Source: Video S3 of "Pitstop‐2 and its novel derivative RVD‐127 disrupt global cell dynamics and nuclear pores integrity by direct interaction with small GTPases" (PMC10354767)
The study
The authors test how Pitstop-2, a small molecule introduced as an inhibitor of clathrin-mediated endocytosis, and RVD-127, a fluorescent derivative they made, act on cultured human endothelial cells (EA.hy926 line), including on cell movement.

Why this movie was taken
It is the solvent control for the short-term motility experiments. The cells receive only DMSO, the solvent of both compounds, and no inhibitor. Imaging is label-free transmitted light (differential interference contrast, DIC), greyscale, single panel. One image every 30 s; 181 frames, about 90 min. The protocol has three stages of 30 min: untreated, then DMSO-containing medium, then washout. Cells were in serum-free medium for 1 h before imaging; the washout medium contains serum. The first frame carries no label and the last is labelled "DMSO washout". No clock or scale bar is visible in these two frames, and the scale is not given.

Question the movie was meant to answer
How do the cells' shape, edges and position behave before, during and after exposure to the solvent alone?

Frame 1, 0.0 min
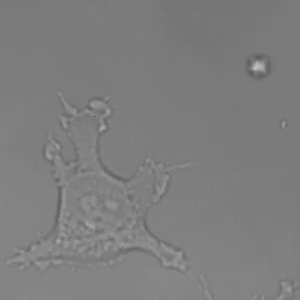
An EA.hy926 endothelial cell crawls by coupling its edge to its adhesions. In motile cells generally, branched actin assembly driven by Rac and Arp2/3 pushes out lamellipodia, integrin adhesions anchor them, and myosin II contraction pulls the body forward and releases the rear. Endocytosis and recycling, partly through clathrin, return integrins and membrane to the edge, which is why an endocytosis inhibitor might alter movement. Here the cell will receive only DMSO, then serum-containing washout medium, so this movie tests what the solvent and the medium changes do by themselves.

After an hour without serum, this cell is well spread and still has active-looking margins. It extends several arms in different directions, with smooth concave edges between them that suggest contractile tension held between anchored tips. Thick, folded rims at the arm tips, strongest in DIC where the edge lifts, are probably ruffles, and thin spikes beside them are filopodia or retraction fibres. The nucleus, with two prominent probable nucleoli, lies in the cell body, and granular organelles crowd on the side away from the longest, flat, organelle-poor arm. That asymmetry hints at a front, but the competing arms leave its direction unsettled, and one frame cannot show which are advancing. The cell has open substrate around most of its edge, and only parts of neighbours are in view.

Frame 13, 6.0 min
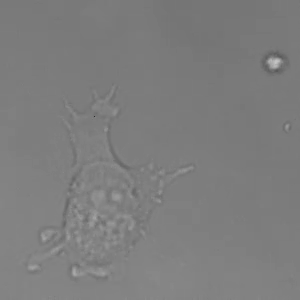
The cell is losing its competing anchors on its own, since this is still the untreated stage. The short side arm and the arm at the lower left shorten over the first few minutes, while the lower right arm stays stretched until 3 min and collapses to a stub by 4 min. A slow shortening fits actin and adhesion turnover; the abrupt one suggests adhesions giving way under myosin tension, followed by recoil. The thick bulge where that arm was is probably its gathered cytoplasm and membrane. The lower margin then changes from concave to rounded, which supports the earlier idea that tension between anchored tips shaped it.

The nucleus shifts modestly toward the long arm, whose tip stays nearly in place but sends out new spikes. That looks like rear release with forward pull. Polarity is still incomplete, though: by 6 min the organelle-rich end has put out new lobes and a finger-like process.

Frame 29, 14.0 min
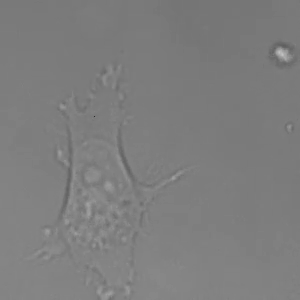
The cell is stretching along one axis by extending both ends, still before any DMSO. The long arm's tip, which had been nearly stationary, now works as a leading edge: ruffles and lobes rise and fall across it from 7.5 min, then one lobe pushes clearly ahead between 11.5 and 14 min. That trial-and-error advance fits bursts of branched actin, with only some protrusions gaining lasting adhesions.

The nucleus moves into the arm's widening base, and its nucleoli change their alignment, suggesting it also turns as cytoskeletal forces act on it. The granular organelles stay behind it. Meanwhile the opposite end spreads a thin, organelle-poor sheet with a ruffled tip, so the rear release I inferred earlier has not settled polarity.

The side arm thins from a spiky lobe to a narrow strand with its tip still in place, probably an anchored remnant. The flanks beside the nucleus become smoother and sharper, consistent with contractile actin bundles under tension between the ends.

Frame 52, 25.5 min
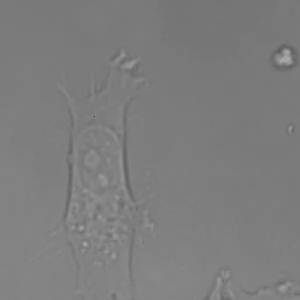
The cell is now committing to one axis, still before any DMSO, as its lateral anchors give way while both ends keep extending. The side strand collapses between 14 and 16 min and leaves faint fibres, which supports the idea that it was an anchored remnant; its adhesions probably failed under tension. The lobe on the opposite flank shrinks more slowly, also to thin retraction fibres. Without these side pulls, the flanks become straighter and nearly parallel, as expected if contractile tension now runs mainly end to end.

Ruffling lobes compete across the front until one advances at its outer corner, while spikes hold the other. The nucleus follows by only about a seventh of its length, and its nucleoli swing closer to the cell axis while staying about the same distance apart, which fits further turning better than elongation alone. Organelles remain behind it.

The opposite end extends out of view, so the cell is elongating more clearly than it is migrating. Side protrusion is not fully suppressed: a small ruffle beside the nucleus rises and collapses between 14 and about 17 min, and a new one grows on the other flank by 25.5 min. Ruffling neighbour margins also enter view from about 16.5 min.

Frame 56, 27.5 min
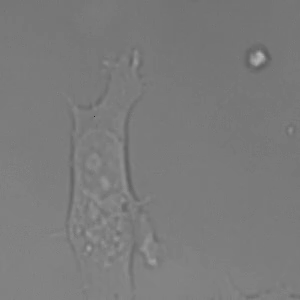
The cell is narrowing its front to one lobe while the flank protrusion expands. Between 25.5 and 26.5 min the spiky half of the front draws into a smooth concave arc, which deepens as its spikes vanish and the corner thins. This fits local loss of protrusion, with myosin tension pulling the edge inward between two remaining anchors. The surviving lobe keeps ruffling, its folds shifting from place to place, but its tip gains little ground and the nucleus does not follow.

The small flank ruffle grows by 27 min into a thin sheet angled rearward, then thickens at its tip, so end-to-end commitment was less secure than I suggested. Rac-driven branched actin is a probable cause. A neighbour's pointed arm also collapses, mostly by 27 min.

Between 27 and 27.5 min the rounded, loose body shifts abruptly and organelle detail changes, perhaps with focus. Fluid flow from an early medium exchange could explain this, but the frames do not establish it; the front and flank changes had already begun.

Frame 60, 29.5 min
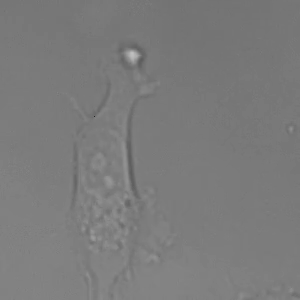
The cell is pulling in its trailing arm and abandoned front corner while the flank protrusion spreads, so its axis is being reopened. The front corner draws back to a thin, still-attached fibre, probably a retraction fibre, as the concave edge deepens toward the nucleus. The arm behind the organelles narrows sharply at 29 to 29.5 min, its sides curving inward as the organelles gather closer to the nucleus. Both fit myosin contraction outpacing edge adhesion, though the nucleus barely moves, so this is not yet net migration.

The flank ruffle flattens from 28 min into a broad, faint sheet with small ruffles at its rim, suggesting that branched actin is now spreading along the substrate. A smaller sheet also grows from the side of the surviving front lobe from 28.5 min.

The loose body sweeps across open substrate between 28 and 29 min, covering more than one and a half nuclear lengths, then slows sharply as it reaches the lobe tip. Fluid movement probably carried it, since a fixed particle stays put; the slowing suggests contact with the cell but does not show attachment, and the source of the flow is not shown.

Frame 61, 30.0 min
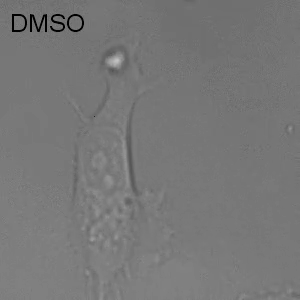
The cell enters the DMSO stage without an obvious whole-cell response. The label first appears here, which makes the early medium exchange I suggested at 27 to 27.5 min less likely. DMSO crosses membranes quickly, but the nucleus, its nucleoli and the tense concave edges hold their positions, and the thin fibre at the abandoned corner is still attached. The main adhesions and contractile bundles therefore probably survived the exchange.

The edge changes most. The small sheet beside the front lobe, thick and ruffled 30 s ago, is now a thin, tapering process; it may have withdrawn or been pressed flat by flow. The trailing arm goes on narrowing into two close edges, leaving short stubs where its sides had been held. That narrowing began before the label, so it cannot be credited to DMSO. The flank sheet remains spread, but its rim ruffles look fainter. Image contrast also steps at this frame and organelle detail is briefly coarse, so the fainter ruffling cannot be credited to DMSO either.

The loose body slides a further quarter of a nuclear length across the lobe, so it is not yet held firmly, though it moves far more slowly than it did over open substrate.

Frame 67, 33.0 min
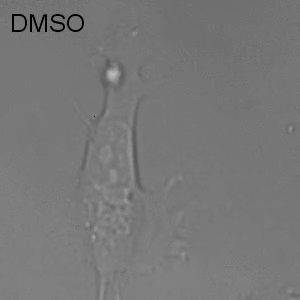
The cell keeps protruding and now moves its body in the first three minutes of DMSO, so the solvent has not stopped its motility machinery. The flank sheet advances outward and its rim ruffles regain contrast, most clearly by 32 to 33 min. The front lobe also spreads ruffles beyond the loose body from about 31 min. The faint rims at the exchange were therefore a brief dip or an imaging effect.

From about 31 min, the nucleus shifts forward and toward the flank sheet, by about a tenth of its length in all. The opposite flank draws inward, the abandoned corner thins to a fine fibre, and the trailing arm narrows. This probably reflects myosin contraction releasing weak adhesions while the sheet supplies new ones, turning the cell toward the sheet. A distant particle stays put, so this is not stage drift.

The loose body has changed from sweeping to creeping: it moves steadily from the lobe tip toward the nucleus, opposite to the nucleus's own advance. It has probably attached and is riding rearward actin flow, as beads bound to a fibroblast lamellipodium do [PMC5299216].

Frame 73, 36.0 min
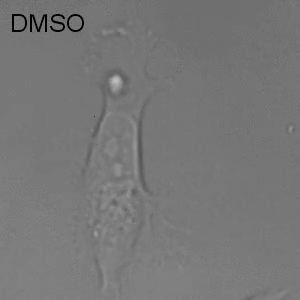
The cell is putting its protrusive effort back into the original front, still in DMSO. The flank sheet's rim ruffles peak around 33.5 min, then fade from 34 min. By 36 min only faint strands lie beyond a sharper body edge, which suggests the sheet is withdrawing and leaving retraction fibres. Over the same minutes the front lobe broadens, and by 36 min a ruffled rim fans across its tip, so a focus change alone is unlikely to explain the fading. Rac-driven actin assembly has probably shifted between competing sites, so I was premature to say the cell was turning toward the sheet.

The nucleus and organelles keep moving forward and slightly sideways. The abandoned corner's fibre shortens and is gone by about 35 min, leaving a straighter flank, and the trailing arm tapers further, consistent with rear and side adhesions releasing under contraction.

The loose body creeps rearward as the nucleus advances, which fits coupling to rearward actin flow. Protrusion and body movement both persist in the solvent.

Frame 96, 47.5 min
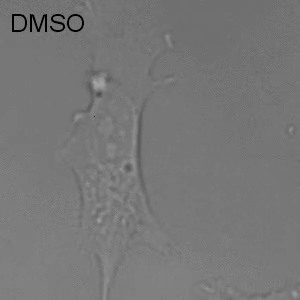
The cell is now truly migrating in DMSO, because its nucleus and organelles travel steadily forward behind the front. The front lobe spreads beyond view, while the trailing arm tapers and becomes a thin strand between 45.5 and 47.5 min. This fits actin-driven protrusion at the front with myosin contraction drawing in the rear.

Side protrusion persists. Beside the nucleus, a small ruffle at 40 min narrows to a spike by 42 min, then gives way to a thin sheet that breaks up the smooth concave flank by 47.5 min. A spike's adhesion may have seeded local branched actin. The opposite flank sheet ruffles again at 42 min, then narrows to a tapered process, so I called its withdrawal too early.

The loose body hardly moves rearward over the substrate now; the nucleus catches up with it as it shifts to the cell's edge and roughens. A round inclusion behind the nucleus becomes more distinct, possibly a vacuole or macropinosome.

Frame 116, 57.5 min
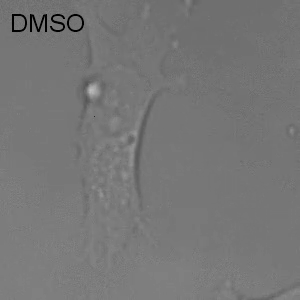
The cell is completing a rear-release cycle while still in DMSO, so its migration now includes detachment as well as protrusion. Its nucleus advances steadily by a little over a third of its own length, and the organelles follow; this is faster than it moved before treatment. The trailing strand thins until 54 min and is no longer visible at 56 min, leaving a blunt rear with faint fibres. Its gradual loss suggests adhesion disassembly under myosin tension rather than a sudden snap like the one at 4 min.

The sheet beside the nucleus proves short-lived: its ruffle disappears by 49 min, and the sheet withdraws to a nearly straight flank. The opposite flank sheet also shrinks to fibres. Above it, the concave edge curves more strongly up to a still-ruffling forward corner, probably because contractile bundles now pull on that newer anchor.

The dark inclusion keeps pace with the nucleus, supporting an intracellular position, and a smaller one appears ahead of it along the concave flank at about 56 min. The loose body instead rounds up and drifts slightly rearward as the nucleus passes it, consistent with surface coupling to actin flow. Fainter organelle detail at 57.5 min probably reflects focus.

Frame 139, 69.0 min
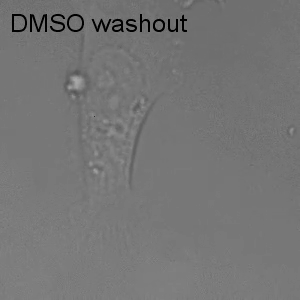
The cell keeps migrating through the DMSO-to-serum washout, with no abrupt contraction or collapse at the change. Its nucleus advances by about a third of its length and the organelles move a little further, closing up behind it. The dark inclusion slips forward between nucleus and concave flank, so it no longer simply keeps pace with the nucleus. The smaller inclusion ahead of it, already there before washout, shifts slightly rearward until the two lie side by side near 65 min. Their opposite motion fits vesicle transport better than one shared cytoplasmic flow, though either is possible.

The front half broadens as a thin sheet fills the notch beside the forward corner by 61.5 min. Serum lipids can stimulate Rac and Rho, but the corner and the opposite flank were already ruffling at 58.5 min, before the washout label. Those flank ruffles and a spiky protrusion at 65 min are transient, leaving a straight flank. Another ruffling margin, probably a neighbour's, works at the edge of view ahead of the forward corner from about 64 min.

The rear flattens into parallel striations that fade as the thicker body withdraws, probably adherent retraction fibres. The loose body now shifts outward and slightly forward with the flank, so rearward flow alone no longer explains its motion.

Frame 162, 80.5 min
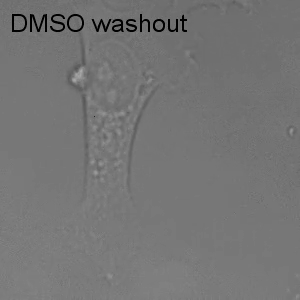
The cell has slowed its advance and is spreading again at its rear, so its two ends now move apart. From about 70 min a small rim appears at one side of the rear, then fans out into a thin, organelle-poor sheet whose ruffled edge moves backward by roughly half a nuclear length by 79 min. Its sides then draw in, and by 80.5 min it has narrowed toward a ruffling tip. Some of the striations I called retraction fibres may therefore have belonged to a surviving thin sheet. Renewed Rac-driven branched actin is likely. Serum may help, but this cell also extended both ends before any treatment. A spiky, ruffling margin, probably a neighbour's, also stands ahead of the forward corner through this interval. Cells that collide often stop and protrude elsewhere (contact inhibition of locomotion) [PMC4761371], so that is another possible cause, although contact is not resolved here.

Meanwhile the nucleus gains only about a tenth of its length. The waist behind it narrows, and the formerly faint flank draws inward and sharpens after 75 min, consistent with contractile bundles tightening between spread ends, although focus may add contrast. The leading inclusion keeps slipping forward past the nucleus into the forward corner, while the second becomes indistinct. The loose body first shifts outward until about 74.5 min, then inward with the flank, supporting attachment there.

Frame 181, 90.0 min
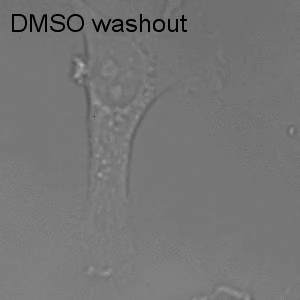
The cell is turning its protrusion toward the forward corner while still anchored behind, so it ends the movie stretched and polarised but hardly advancing. The corner's rim moves outward by nearly half a nuclear length as ruffles flare at 83.5 min, fade and return by 87 min, fitting bursts of branched actin. The concave edge lengthens and curves further toward the corner, the opposite flank draws inward, and the nucleus shifts slightly that way, probably under contractile pull. Organelles line the nucleus on that side, while the dark inclusion is lost among them by 85 min.

The rear sheet stops gaining ground after about 83.5 min and looks narrower, and its edge eases slightly forward, yet its tip ruffles in repeated bursts to 90 min, so it has not been released. The loose body stays on the flank, supporting attachment. Neighbours lie at both ends: one margin keeps ruffling ahead of the forward corner, probably another cell's, and a second appears beyond the rear by about 84.5 min.

Across all three stages this cell kept ruffling, retracting and shifting its nucleus, so neither DMSO nor the exchanges visibly blocked motility. Varied behaviour before treatment makes subtle solvent or serum effects impossible to judge from one cell.

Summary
This EA.hy926 cell moves by letting protrusions compete, keeping those that adhere and pulling its body after them. Actin assembly, integrin adhesion and myosin tension probably drive this, though none is labelled here. At 0 min several arms pull against one another. One side arm collapses abruptly by 4 min and a side strand goes at 14 to 16 min, so by 25.5 min the cell is elongating along one axis. That commitment is reversible, because a flank sheet grows from about 25 min, ruffles until about 33.5 min and then fades as the front lobe spreads. In DMSO the nucleus and organelles advance while the rear thins, and its strand is gone by 56 min. Movement continues through washout (69 min), then slows as the rear spreads a new sheet from about 70 min. By 90 min the forward corner and the rear both ruffle, leaving the cell stretched between opposing anchors.

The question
The movie answers partly. The cell changes shape, ruffles and retracts in all three stages. Corrected for a small field drift, its nucleus moves about 0.5 of its length in the untreated half hour, about 0.9 in DMSO and about 0.4 in washout, so its longest advance is in the solvent. The frames at 30 to 33 min show no lasting arrest after DMSO arrives, and those around 60 to 69 min show no collapse at washout. In the companion movies, image change over 2 min falls to about a fifth of its starting level in Pitstop-2 and about an eighth in RVD-127, then rises after washout. Here it falls only to about three quarters and does not rise again. The solvent and the exchanges therefore did not block motility. Subtle effects remain unresolved: this is one cell with variable behaviour before treatment, its front leaves the view, focus and contrast vary, and washout also adds serum.

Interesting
The nucleus appears to rotate. Its nucleoli lie across the future migration axis until 6 min, then swing by nearly 60 degrees by 25.5 min, at almost constant separation. Nuclear elongation of about 1.3-fold is too small to explain this. I am fairly sure of an in-plane turn, less of its cause; three-dimensional imaging of labelled chromatin, with myosin or LINC-complex inhibition, would test it.

The loose body sweeps onto the front lobe at about 29 min, slows, creeps rearward from 30 to about 42 min, then stays with the flank to 90 min. It probably binds the surface and couples to actin flow, as beads on fibroblast lamellipodia do [PMC5299216]. Attachment is likely, its identity unknown; coated beads with labelled actin would test coupling, and a membrane dye would show whether it was internalised.

The rear spreads again from about 70 min as the nucleus slows. Serum may raise Rac activity there, polarity may simply fluctuate, as it did before treatment, or a probable neighbour seen ahead from about 64 min may trigger contact inhibition of locomotion [PMC4761371]. I am confident of the spreading but not its cause; comparing serum and serum-free washouts across many isolated cells, with a Rac sensor, would separate these.

